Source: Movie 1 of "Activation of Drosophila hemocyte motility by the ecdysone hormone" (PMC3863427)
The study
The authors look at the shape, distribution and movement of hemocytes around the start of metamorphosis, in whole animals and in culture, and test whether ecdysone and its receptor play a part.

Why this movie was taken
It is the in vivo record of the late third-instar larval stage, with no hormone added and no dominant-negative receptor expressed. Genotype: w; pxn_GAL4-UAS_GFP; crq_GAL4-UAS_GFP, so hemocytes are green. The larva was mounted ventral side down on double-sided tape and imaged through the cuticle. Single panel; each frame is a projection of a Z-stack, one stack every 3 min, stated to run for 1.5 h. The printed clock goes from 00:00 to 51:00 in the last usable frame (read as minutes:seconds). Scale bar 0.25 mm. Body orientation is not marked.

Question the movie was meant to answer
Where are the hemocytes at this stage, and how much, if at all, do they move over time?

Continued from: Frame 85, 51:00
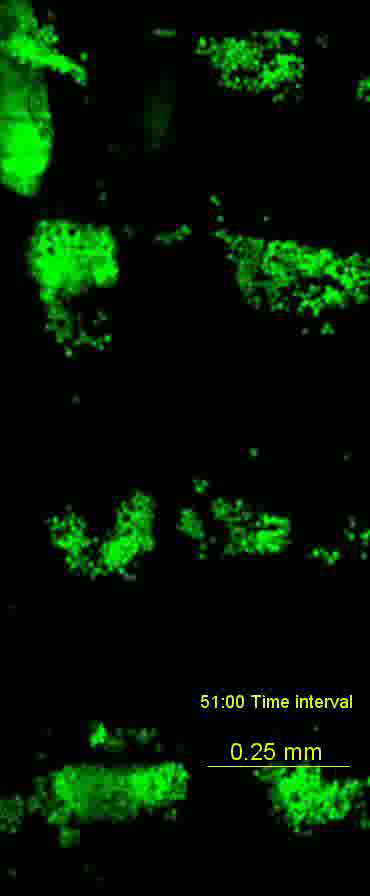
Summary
In this late larva, most visible plasmatocytes, marked by pxn- and crq-driven GFP, sit as compact cells in paired segmental patches. Other work describes such sessile hemocytes as held between epidermis and muscle (PMC4357286), beside a pool circulating in hemolymph. Four rows are present at 00:00 and remain at 51:00. The patches shift with what is probably body-wall movement: the two fourth-row patches, on opposite sides, move together along the body axis by up to about 30 µm per 3-min step (step correlation 0.87), and row-three cells streak into parallel combs at 30:00, then look compact again at 33:00. Such shared, largely reversible changes fit attached cells carried by a moving wall better than crawling or spreading. On one side, rows one and four also draw about 60 µm (4%) closer over the movie. A large organ, perhaps salivary gland, fat body or gut, slides from row one toward row two by 12:00–15:00, back by 21:00, forward by 27:00, back by 30:00, forward at 39:00, back at 42:00 and forward again at 51:00. Second-row hemocytes keep their places throughout. Body-wall or gut contractions probably drive the organ, but neither is visible directly.

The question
The hemocytes are mostly in segmental patches, probably against the dorsal or dorsolateral wall, with few cells between. They move little: the broad second-row patch shifts by about 5 µm or less in any step, and shifts elsewhere are mainly collective, with no dispersal. The exceptions are local: one row-three cluster compacts from about 135 to 75 µm along the body axis by 21:00 and stays compact. The movie answers clearly for location and large-scale movement, but only partly for individual motility. Sampling every 3 min, motion during stacks and compression hide short crawling, neighbour exchange and fast circulating cells. Only 51 min of the stated 1.5 h was seen, in one animal. It supplies a baseline: in the paper's prepupal movie of the same genotype, many hemocytes are scattered between patches and elongated. This larva alone cannot test ecdysone or its receptor, though other work finds that blocking the receptor in hemocytes stops dispersal at metamorphosis (PMC3812043).

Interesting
First, second-row hemocytes stay put, and grow no brighter, as the organ arrives at 15:00, and they stay as it shuttles past until 51:00. They may be anchored strongly enough to resist shear, or sheltered behind muscle. Confidence is high for staying, low for mechanism. Labelling muscle and basement membrane, then removing Eater, which plasmatocytes need to be sessile (PMC4359741), or integrins would separate these.

Second, a clump of about three cells below the broad second-row patch moves about 23 µm in the first 6 min, while the patch and a single cell beside it move about 5 µm or less; both clump and cell then stay in view nearby until 51:00. Together with the compacting row-three cluster, this is the best hint of local movement, though depth change or wall folding could mimic it. Confidence is moderate that they moved, low that they crawled. Photoconverting those cells, with a wall marker and peripheral neurons labelled, would test persistence and attachment.

Third, small groups between rows come and go. The one above row three sits in nearly the same place from 15:00 to 30:00, vanishes, and returns by 39:00 about 30 µm aside, which suits a change in depth. Groups seen briefly between rows one and two (03:00–06:00) and between rows three and four (09:00, 30:00) are better candidates for circulating cells. Confidence is low, given compression. Faster volumetric imaging, and photoconversion of one patch followed by hemolymph sampling, would measure exchange.

